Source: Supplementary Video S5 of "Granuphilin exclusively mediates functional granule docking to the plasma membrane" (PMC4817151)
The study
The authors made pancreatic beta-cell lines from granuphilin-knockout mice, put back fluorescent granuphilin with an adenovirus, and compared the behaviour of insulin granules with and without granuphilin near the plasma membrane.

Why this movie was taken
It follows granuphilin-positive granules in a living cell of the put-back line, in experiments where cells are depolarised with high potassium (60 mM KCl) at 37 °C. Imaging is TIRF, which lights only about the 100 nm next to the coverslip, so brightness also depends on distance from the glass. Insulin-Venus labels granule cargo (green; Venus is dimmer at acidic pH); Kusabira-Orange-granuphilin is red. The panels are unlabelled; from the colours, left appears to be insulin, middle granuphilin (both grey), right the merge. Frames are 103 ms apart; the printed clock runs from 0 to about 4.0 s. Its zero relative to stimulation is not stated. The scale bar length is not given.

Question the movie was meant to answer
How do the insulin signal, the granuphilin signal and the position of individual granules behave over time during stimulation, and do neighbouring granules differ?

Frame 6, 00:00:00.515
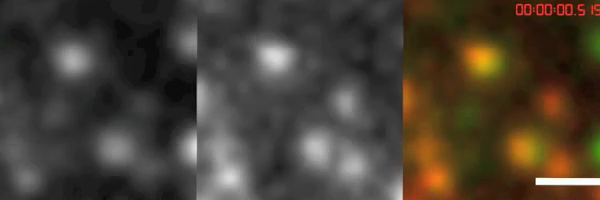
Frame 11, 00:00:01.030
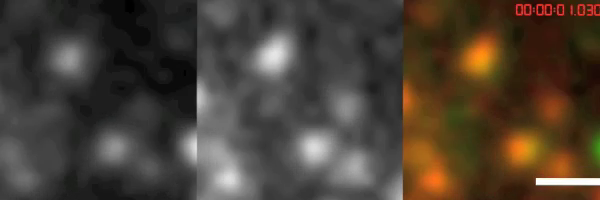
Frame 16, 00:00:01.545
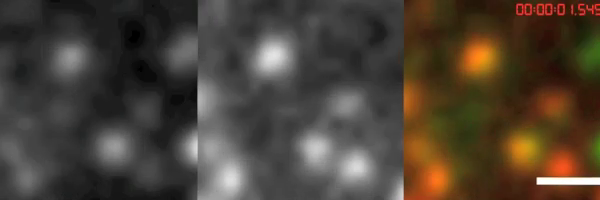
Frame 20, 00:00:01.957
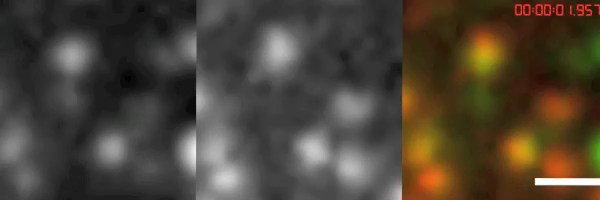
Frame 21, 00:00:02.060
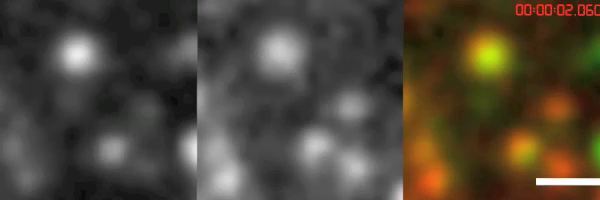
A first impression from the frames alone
A granuphilin-poor insulin granule approaches the future fusion site, arrives just before the flash and then stays. Seen: the spot does not first appear at 1.85 s, as the notes suggest. A faint insulin spot without matching granuphilin flickers further off on the same side from about 0.1 to 0.8 s and again at 1.2-1.4 s. It then lies closer to the granule by 1.85-1.96 s, and after the flash it stays near there to the last frame. Inference: this is probably one weakly tethered granule moving in and being caught beside the docked one. Contact might help trigger fusion, both might respond to a shared local calcium or cytoskeletal cue, or the timing may be chance. Identity across the faint frames is not certain.

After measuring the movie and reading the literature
Neighbouring granule shifts just before docked granule fuses
In one filmed event, a faint insulin granule lacking visible granuphilin jumped closer to a docked granule about 0.2 s before that granule released its insulin, and stayed there; one event cannot tell whether this was linked to the release or coincidence.

What cannot be tested comes first: these files hold one usable docked-granule fusion with such a neighbour, so recurrence and cause are untested. The only pooled check, 16 automatically chosen fusion candidates in S3, showed no neighbour arrival specific to the last frame before fusion, with low power. The other close-up, S4, a different type of fusion, showed no clear arrival.

Within that one event the first reader saw something real. Below the docked granule lies a dim insulin spot without measurable granuphilin. It is visible in nearly every frame. Through frame 18 it stays near one place with slight drift. In frame 19 (1.854 s) it is about 14 pixels right and, within a further frame or so, 13 pixels up, nearer the docked granule, and it remains there. Fitting both places shows the old one emptying as the new one fills, so one granule stepping is likelier than two granules swapping visibility. The spot is brighter afterwards, which fits a move nearer the glass but leaves identity inferred.

The docked granule's insulin flash peaks in frame 21, two frames later. In frame 20 the docked granule itself is displaced in the same direction, seen in the granuphilin channel. The stage did not move then, and the spot persists after the bright granule's insulin is gone, so neither drift nor its tail explains it.

Several measurements speak against a link. The docked granule's displacement largely reverses while the neighbour stays. Three of five tracked non-fusing granules step in this clip, and the other two steps go in other directions. The two spots never merge into one peak, so contact is not shown. Given one step, its falling within three frames before the flash has a chance near 8%, in a feature picked after viewing. "Caught beside the docked granule" cannot be told from ordinary immobility.

The source paper supplies the ordinary ingredients: granuphilin-negative granules are mobile (Fig. 2), and docked granules move more just before fusion, citing this video and plotted in Fig. 4b, where neighbouring inert granules stay flat on average. The neighbour here is not mentioned. A review confirms late mobility before fusion in insulin granules. My limited searches found no paper on a granuphilin-poor neighbour repositioning before a docked granule fuses.

Verdict: a confirmed, small, single-event observation. Coincidental motion of a mobile granule is the best-supported reading, a shared local movement remains a serious rival, and a trigger role is unlikely. Raw two-colour tracking around many fusion sites, against time-matched non-fusing docked granules, would decide.

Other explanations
1. A shared local cortical movement or cue shifted both granules (about 35%). FOR: same direction within one frame of each other, no stage drift; two of five non-fusing granules step within three frames before the flash. AGAINST: only 1 of the 3 stepping non-fusing granules shares the docked granule's direction; the docked granule returns while the neighbour stays. 2. Neighbour arrival helps trigger fusion (about 6%). FOR: it precedes the docked granule's displacement and the flash. AGAINST: one event; peaks stay separate; S3 pool shows no pre-fusion excess (low power); S4 shows none. 3. Two stationary granules, one fading and one appearing (about 7%). FOR: brightness differs before and after; TIRF depth changes. AGAINST: exchange in one frame. 4. Deconvolution, interpolation or bright-granule tail (about 2%). FOR: no-neighbour deconvolution was used, and the step is small relative to optical blur. AGAINST: the spot stays at the new site after the bright granule's insulin has gone. 5. Stage drift: excluded. 6. Residual released insulin: cannot explain a spot already moved two frames before the flash; may add signal in frames 22-24.

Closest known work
Nearest: PMC4817151 (source, opened): docked granules become mobile just before fusion and granuphilin-negative granules are mobile. Left as new: the timing and position of one granuphilin-poor neighbour's step relative to one such fusion, n = 1. PMC9478610 (opened, passages): review; insulin granules increase lateral displacement in the last seconds before fusion, caging diameter widens directly before fusion; a MIN6 study cited there found no clustering of fusions or compound exocytosis; concerns the fusing granule, not a neighbour. PMC10511056 (opened, passages): Munc13b gathers on granuphilin-positive granules about 2.8 s before fusion; a molecular precursor, not a neighbouring granule. PMC12393827 (opened, passages): liprin-alpha1 clusters localise fusion; no neighbour approach in passages read. PMC9988257 (opened, one section): Rab27 effectors and prefusion behaviour; no neighbour effect in the section read. PMC11795275 (not opened, abstract opening only): compound exocytosis in beta cells; here the neighbour does not fuse.

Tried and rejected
First two-Gaussian fit hit bounds (x=54, sigma=14) in many frames, so positions were redone by peak-finding and fixed-site fits; only its rough gap is quoted. S3 pool of 16 candidates: largest ring rise one frame before fusion 6.42±1.08 vs control 4.19, but fusion sites were also higher at earlier lags (4.7-6.5), so nothing lag-specific; the measure did register fusion itself (14.3 vs 4.5), so it detects large changes only. Candidates were not checked by eye; some may be moving granules. Scan for paired gain and loss found this swap but also comparable changes elsewhere, including (115,143) to (106,166) near frame 25. The S4 scan was dominated by a bright granule and its flash-centre estimate landed there, so it is weak. The base rate of steps in granuphilin-negative granules of S1/S2 was not measured. My earlier preference for a shared cortical shift was dropped to a rival because directions of other steps differ and the docked granule's displacement reverses.

